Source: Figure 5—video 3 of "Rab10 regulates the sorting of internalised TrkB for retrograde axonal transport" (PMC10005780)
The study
The authors use primary hippocampal neurons from embryonic mice to ask whether Rab10, a regulator of membrane trafficking, has a part in how the BDNF receptor TrkB is handled after uptake in axons, and how Rab10-carrying compartments behave in living cells.

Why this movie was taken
It is a supplementary live-cell recording of Rab10 compartments outside the distal axon. A neuron in mass culture expresses EGFP-Rab10 and is filmed at steady state. The view is an area of the cell body at the base of a primary neurite. There is one panel and one fluorescence channel; colours code EGFP-Rab10 intensity (apparently black and blue low, green middle, yellow to white high), not different markers. An opening text card gives frame size 16.6 x 11.3 µm, acquisition 2 frames/s and playback 7.5x; it fades into the recording. Orange arrowheads are added by the authors to point out structures; the invideo.io mark is from editing software. Many file frames are repeats. No running clock is mentioned.

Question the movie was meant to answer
What forms do Rab10-positive structures take in this region, and do they move, and if so how?

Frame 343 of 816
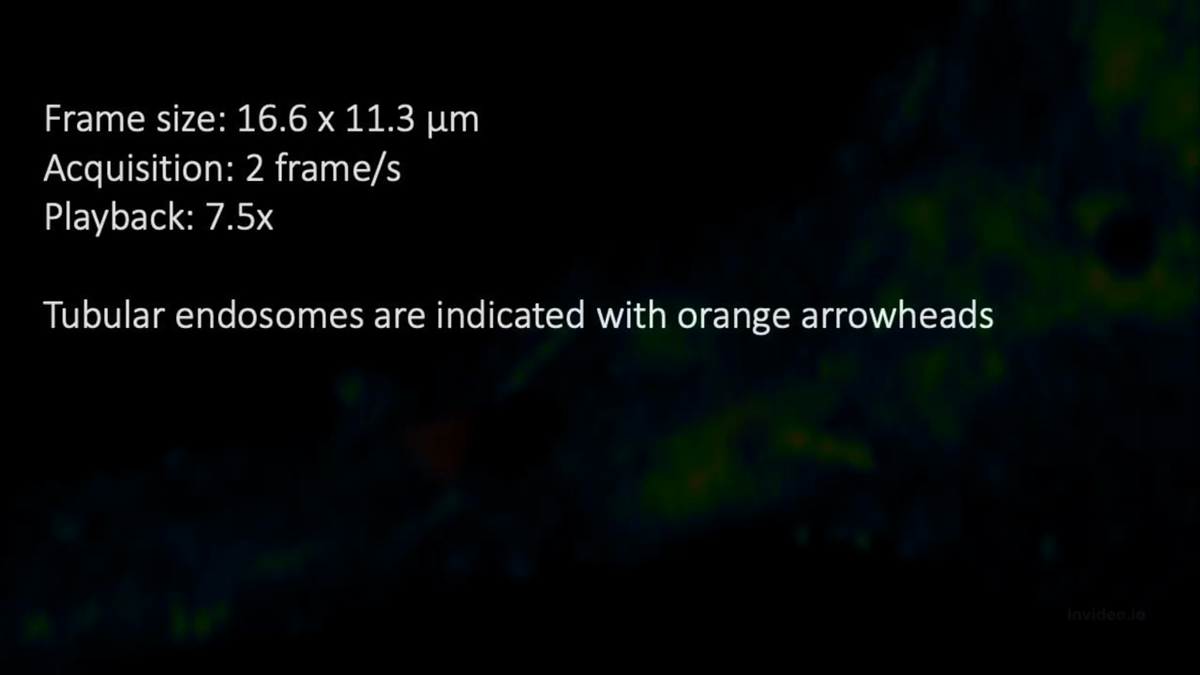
Rab10 is a molecular switch that sorts membrane in this neuron: in its GTP-bound form it sits on membranes and recruits effectors, including links to motors, and after GTP hydrolysis it can be extracted back into the cytosol. EGFP-Rab10 therefore reports both membrane-bound and soluble protein, and since it is overexpressed, the soluble pool may be enlarged. In other cells Rab10 marks recycling endosomes, secretory carriers and ER-associated tubules, and such tubules are often drawn out along microtubules by kinesins or dynein. The base of a primary neurite is a busy gateway, where carriers pass between the sorting organelles of the cell body and the process. The recording asks what shapes Rab10 compartments take here and whether they travel, with no BDNF pulse stated.

The neuron shows a broad cell body narrowing into the neurite, with Rab10 in diffuse patches in the soma and smaller spots along the process. A thin streak about 1 µm long near the neurite base, close to the authors' arrowhead, is probably one of the tubular endosomes named on the card. A round organelle about 0.8 µm wide in the soma excludes Rab10, possibly a vacuole or lipid droplet. The fade-in prevents judging Rab10 abundance, and a single frame cannot show movement.

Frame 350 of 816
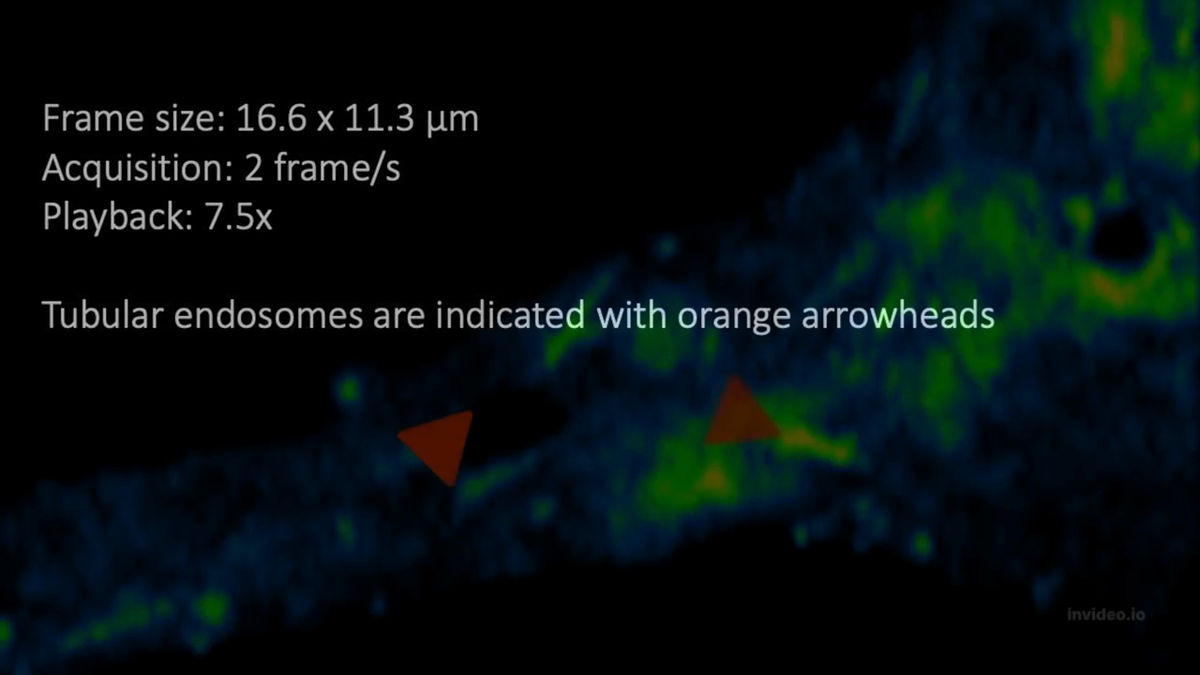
Rab10 sits on two tubular carriers at the cell body-neurite junction, and over these one or two seconds they behave differently. The brighter tubule, about 1 µm long at the edge of a Rab10-rich patch in the soma, keeps its place and angle, as if anchored to a sorting endosome or paused on a microtubule. The one nearer the neurite changes from a faint line to a short rod and then a longer streak pointing along the process, which suggests sliding or stretching by motors, although tilting into focus could look similar. This second tubule, rather than the streak across the dark gap from it, seems to be what the first arrowhead marks.

Small Rab10 spots farther along the neurite rearrange between exposures, too sparsely sampled to give a net direction. The Rab10-free organelle stays put, while Rab10 membranes border it unevenly, possibly crowded against it rather than belonging to it. The overall brightening is the fade-in, not Rab10 recruitment.

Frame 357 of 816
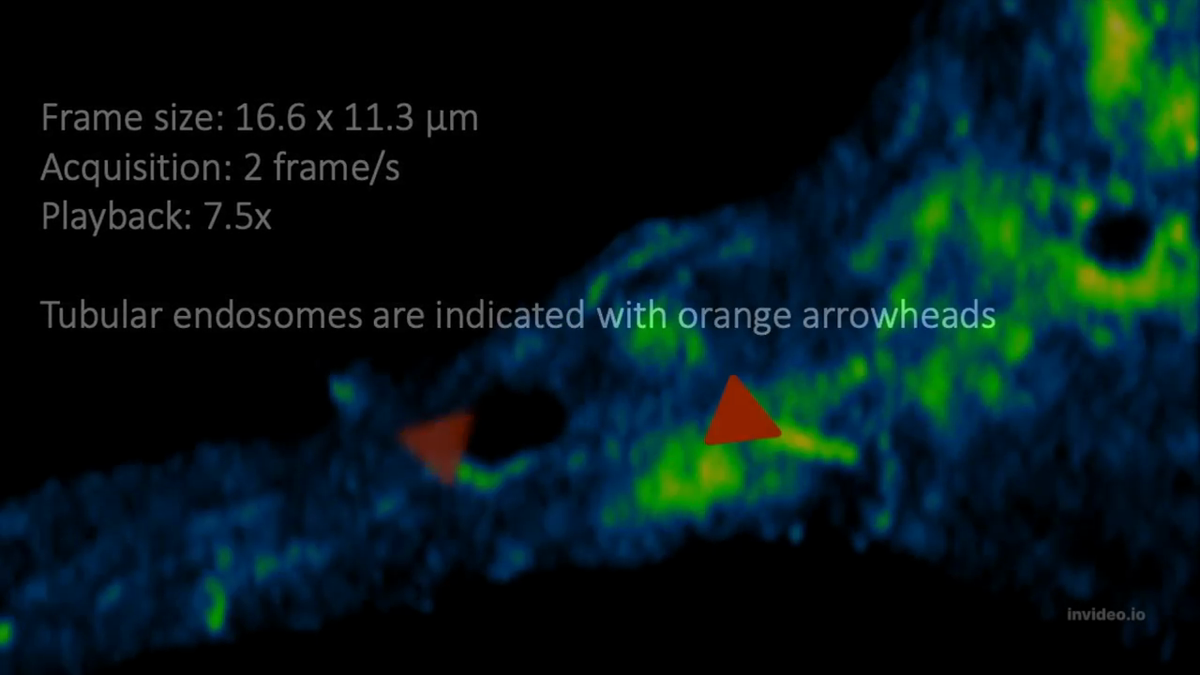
Rab10 tubules at this junction flex and reshape over about one or two seconds, with no clear net travel. The tubule nearer the neurite goes from a straight, tilted streak to a faint arc, then a shorter, brighter hook along the underside of the dark oval. That fits a flexible membrane tube bending around an obstacle, perhaps held at one point while motors or cytoplasmic flow move the rest, though a focus shift could also shorten it. This weakens the earlier suggestion of sliding or stretching along the process.

The "dark gap" beside it now has faint cytoplasm around it, so it is more likely a second Rab10-free organelle, about 1.6 µm long, than empty space.

The soma tubule stays in place and looks straighter, while small Rab10 spots near its tip rearrange between exposures. Farther along the neurite, an elongated Rab10 structure is replaced by a spot, a row of puncta and then a short rod, which could be one compartment reshaping or several passing through focus.

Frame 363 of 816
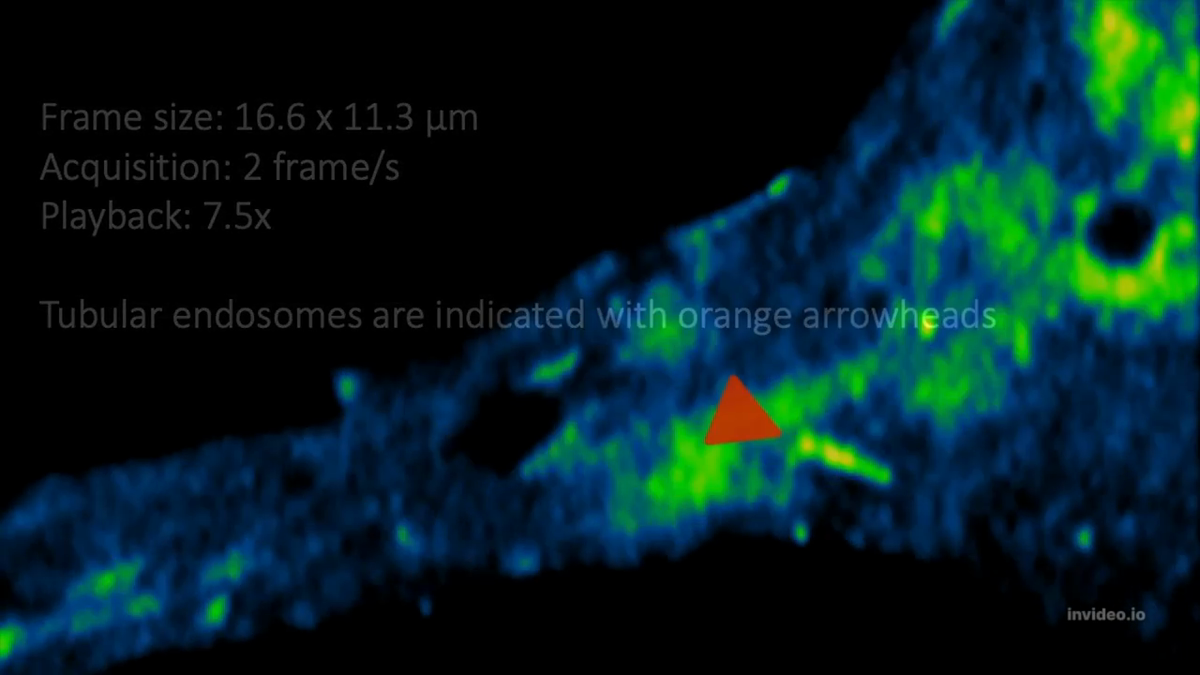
The tubule in the soma, which earlier looked anchored, now makes a short run. It slides about 0.5 µm along its own axis, away from the neurite, and then nearly stops. Its leading tip advances while its rear end clears the Rab10-rich patch, so the approximately 1.3 µm tubule is moving and not only lengthening. A burst then a pause, probably within about a second, fits a motor pulling it along a microtubule, so the earlier "anchored" state was probably a pause. A small Rab10 spot ahead of its tip appears and is gone by the end, through fusion, departure or loss of focus.

The neurite-side tubule unbends from its hook into a straighter streak on the soma side of the dark oval, then blends with nearby Rab10 membrane, so it can no longer be followed with confidence. The oval itself becomes angular, which suggests a deformable compartment such as a vacuole, and a short Rab10 rod appears along its opposite side. By contrast, the small round Rab10-free organelle deeper in the soma barely moves.

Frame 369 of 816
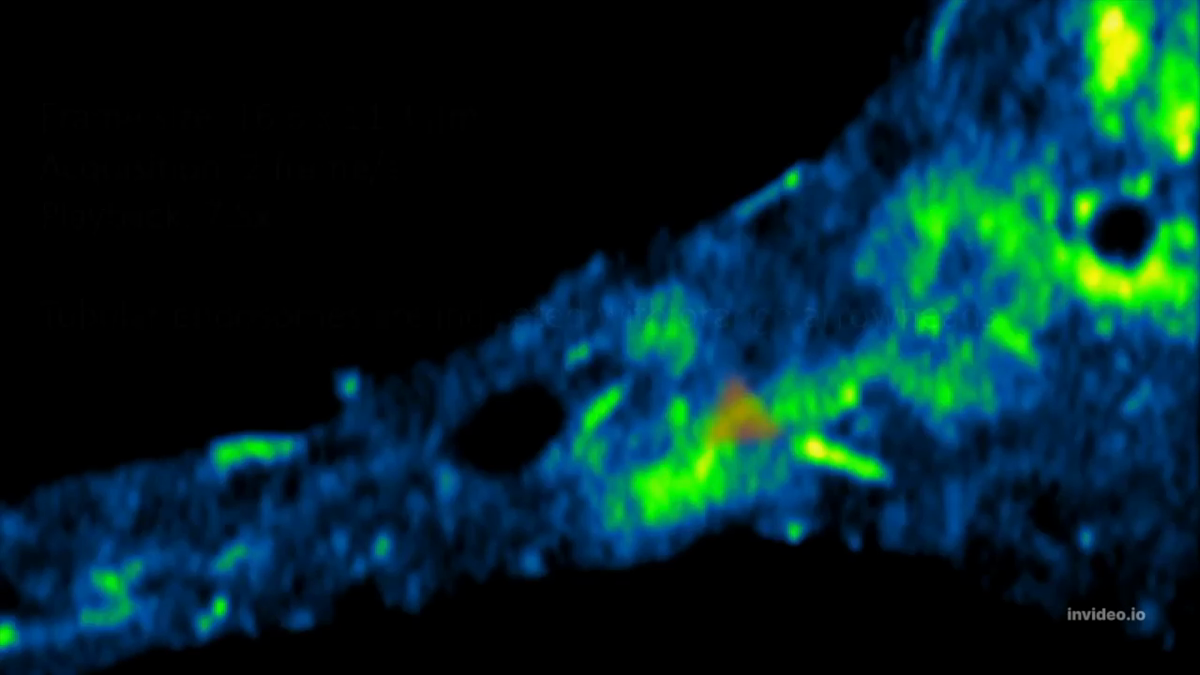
A Rab10-positive rod, about 1.2 µm long, appears abruptly along one margin of the neurite and then almost stays put, shifting at most about 0.2 µm away from the soma. It is absent in one exposure and complete in the next, so it probably came into focus or arrived quickly and paused. Meanwhile the rod beside the dark oval disappears. That rod is unlikely to be the same carrier, since over 4 µm in about half a second would far exceed typical microtubule-motor speeds.

The soma tubule holds its position and length, consistent with a pause after its run. Its neurite-side end lies beside an arrowhead of its own, so the authors count this tubule, like the one that lay beside the oval, among the tubular endosomes.

On the soma side of the oval, a short tilted Rab10 rod becomes distinct from the neighbouring patch, possibly the tubule lost earlier. The oval regains a smooth outline, which supports a deformable compartment.

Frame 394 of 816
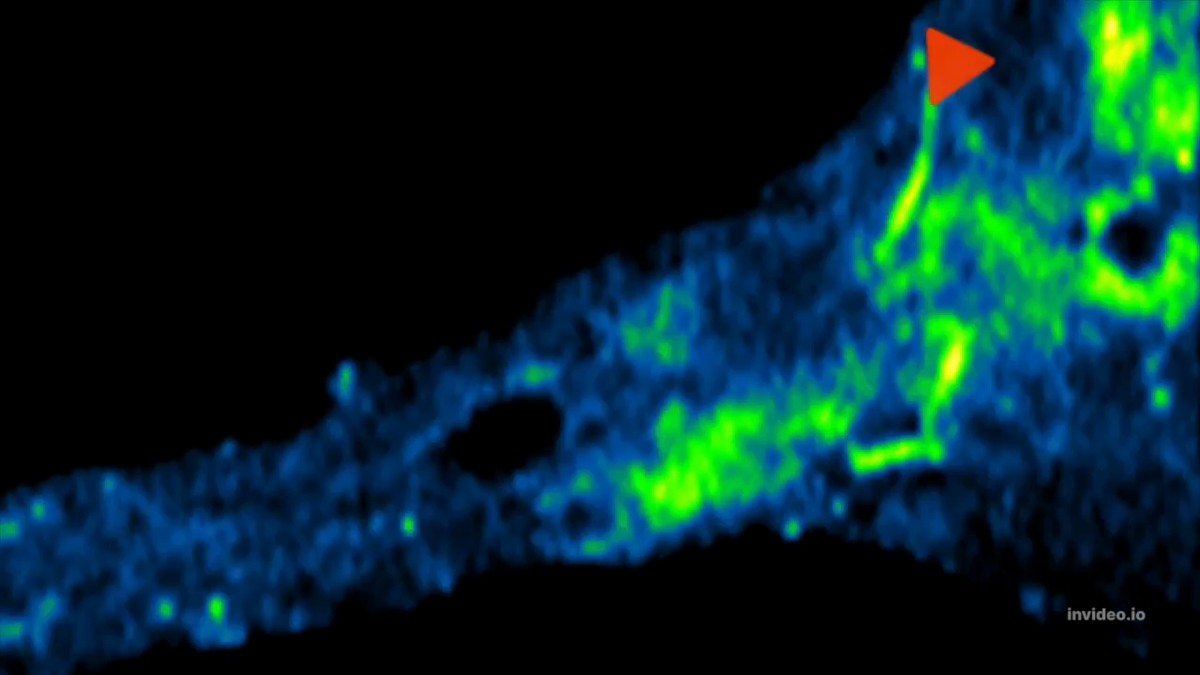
Rab10 membranes in the soma now form long, linked-looking tubules, over about four seconds. The paused soma tubule bows in the middle, straightens and settles at a new tilt with its length still about 1.2 µm. This supports a flexible tube swivelling between attachments rather than a carrier making net progress. A Rab10 spot and then a thin arm reach its end farther from the neurite, and a bright second tubule finally meets it there at an angle. They may be tethered, fusing or following crossing microtubules, but overlap below the resolution limit would look the same.

Near the soma margin, a thin tubule enters from beyond the recorded area, and its tip advances roughly 2 µm over the last second toward the neurite base, with its brightest segment at the front. Progress in the same direction over three exposures favours motor-driven sliding or extension over a tube merely tilting into focus. The new arrowhead marks this tubule.

The neurite-margin rod fades in place early on, so departure or focus loss cannot be separated.

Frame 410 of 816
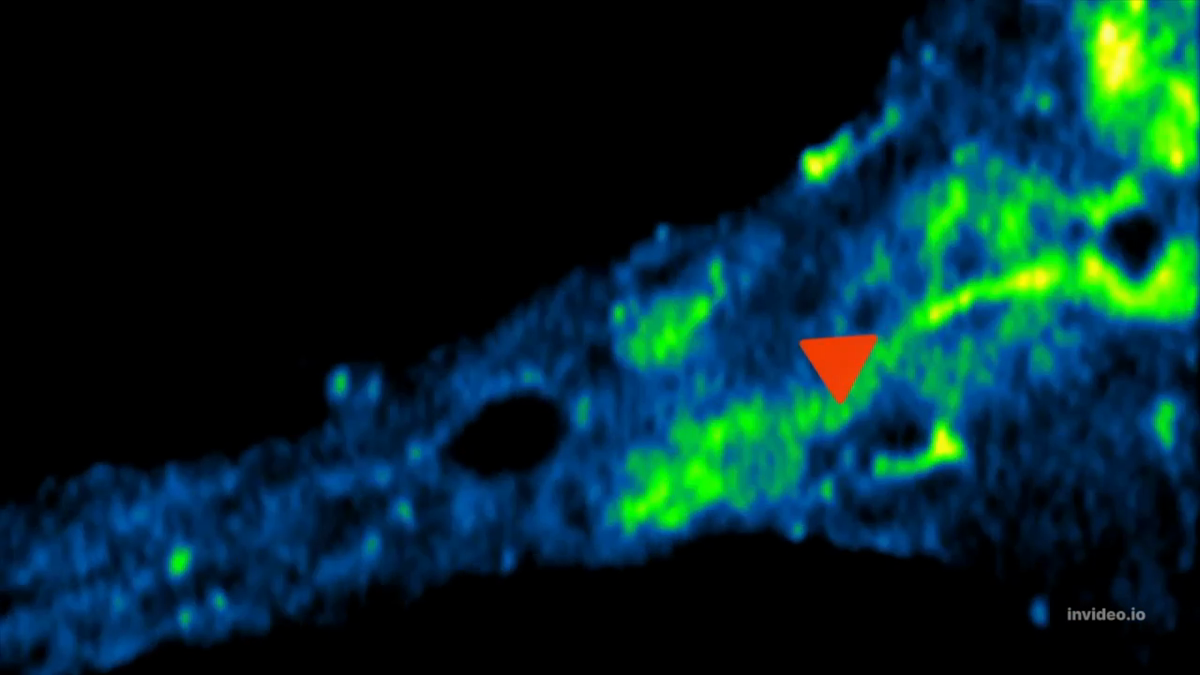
The marginal soma tubule now makes a directed run toward the neurite. Over two exposures, about a second, its leading tip advances roughly 2.4 µm while its rear follows, and its length stays near 2 µm, so it travels rather than only elongating. It swings into line with the neurite as it goes, which suggests motors pulling along a curved track. This supports the sliding interpretation over tilting into focus. It then breaks up into short remnants or leaves focus, so its entry into the neurite is not shown.

A second tubule, marked by the new arrowhead, appears as a short rod and in the next exposure reaches deeper into the soma, to the membranes around the round Rab10-free organelle. Rab10 tubules here can thus head either way, probably using opposing motors or differently oriented microtubules.

The angled link to the paused soma tubule is lost within one exposure, favouring transient contact or overlap over stable fusion. That tubule stays nearby, bowing and brightening at its deeper end.

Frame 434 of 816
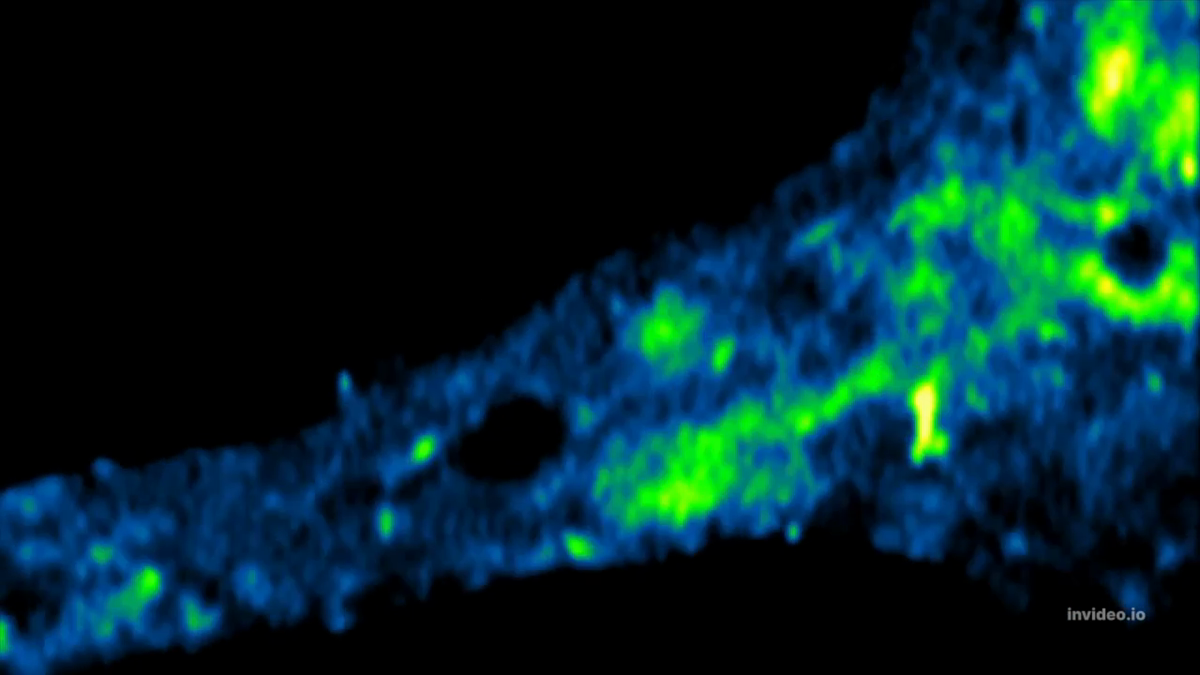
Rab10 tubules here alternate between fast departures and reorientation in place. The inbound tubule keeps sliding deeper: its rear end follows by about 1 µm per half second until, after about a second, it merges with the bright Rab10 membrane beside the round Rab10-free organelle. Focus loss would not carry the rear end steadily inward, so this is most likely delivery to that membrane by motors, at roughly 2 µm/s; whether it fused there or only came to lie against it cannot be resolved.

The previously paused soma tubule holds for about a second, then a bright rod of about 0.8–1 µm stands nearly at right angles where its deeper end had been. If this is the same carrier, it swivelled about that end within half a second, as a tube held at one point and pulled onto a crossing microtubule might. The rod then bows, straightens and gains a small foot, with almost no net travel.

At the soma margin, a short remnant moves about 1 µm away from the neurite before fading, possibly a reversal. A Rab10 spot also settles beside the dark oval for about two seconds.

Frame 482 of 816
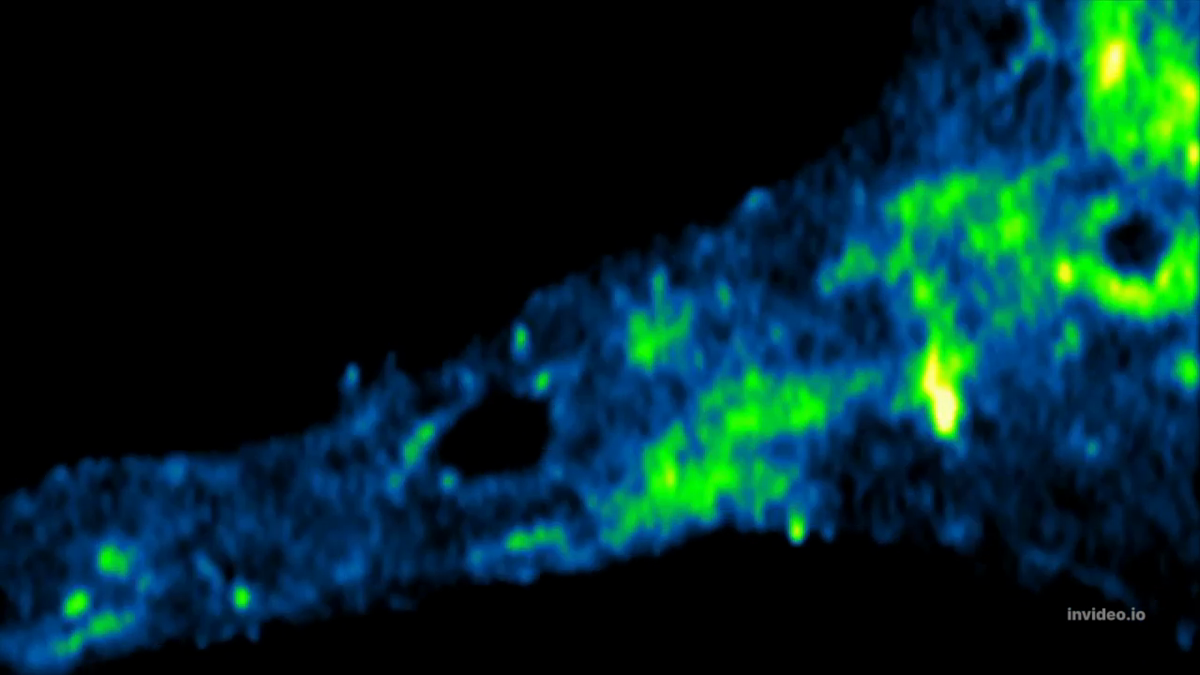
Rab10 carriers here show two behaviours over about eight seconds: compaction in place, and transport around an obstacle. The upright soma rod shortens within about two seconds to a bright spot roughly 0.5 µm wide and holds there for about four seconds. A tube rounding up, or tipping end-on toward the objective, would both concentrate the signal. A second Rab10 spot then appears on its deeper side within one exposure, and the pair settle into an elongated cluster over about two seconds. They may be docking or fusing, though re-extension of the original tube or overlap could look similar.

Beside the dark oval, a hooked Rab10 tubule appears at its soma end and stretches along one margin within about two seconds, draws back to the soma half, then extends again to the neurite end as a bright rod, leaving a short remnant. The net advance of about 1.5–2 µm in three to four seconds fits a motor pulling along a track that skirts the compartment, and the setback fits a motor letting go before a second pull. A long strand linking two soma patches is more fleeting, gone within about two seconds, while a thin upright tubule stands beside the round Rab10-free organelle for about three.

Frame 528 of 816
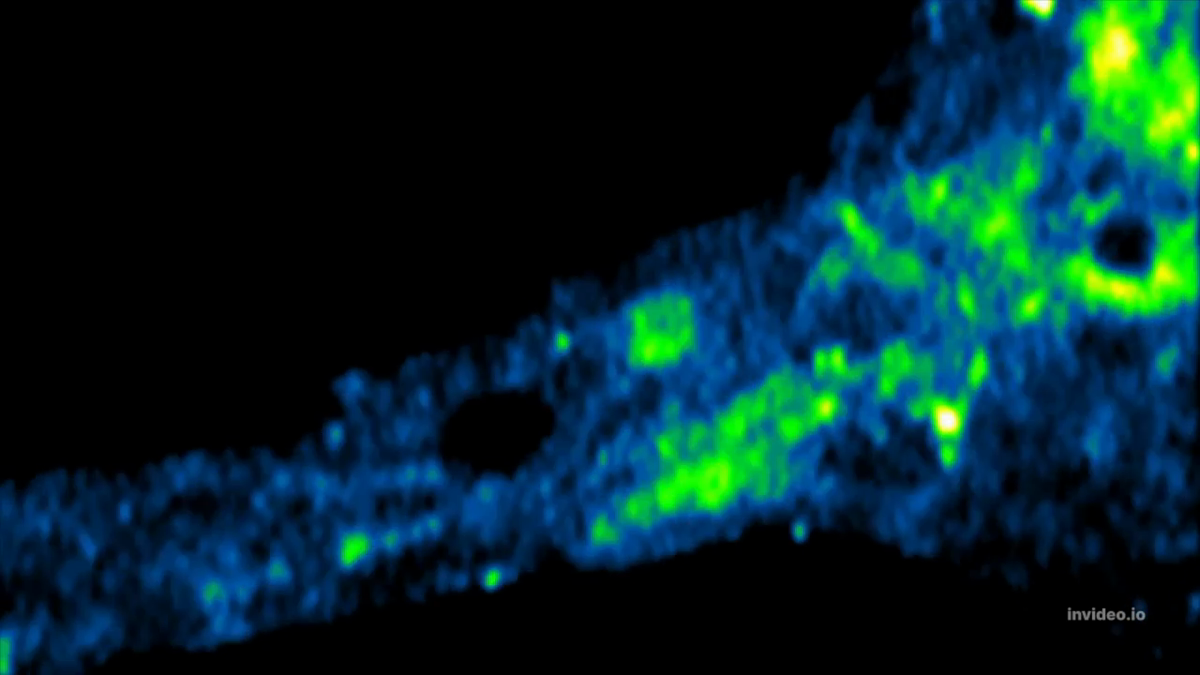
The brightest Rab10 compartment in the soma switches shape while staying put. Within about a second the two-lobed cluster compacts to one spot about 0.5 µm wide, holds for roughly seven seconds with slight elongation, then extends into a tilted rod with a faint tail toward the Rab10-poor soma margin for about half a second, and ends as a spot with a small foot. This reversibility favours one tethered tube repeatedly drawn out and relaxing, or tipping in focus, over the docking or fusion I raised earlier.

Beside it, Rab10 membrane forms a strand from the patch near the neurite base toward the round Rab10-free organelle, then breaks into puncta, perhaps by fission or by separate carriers dispersing. At the neighbouring patch, a ring about 0.8 µm wide lasts about a second and gives way to an arched finger, possibly a curled tubule opening.

The rod at the oval's neurite end pauses, then shrinks to a spot. A similar rod appears briefly beneath the oval, but its identity is uncertain, and neurite puncta show no traceable direction.

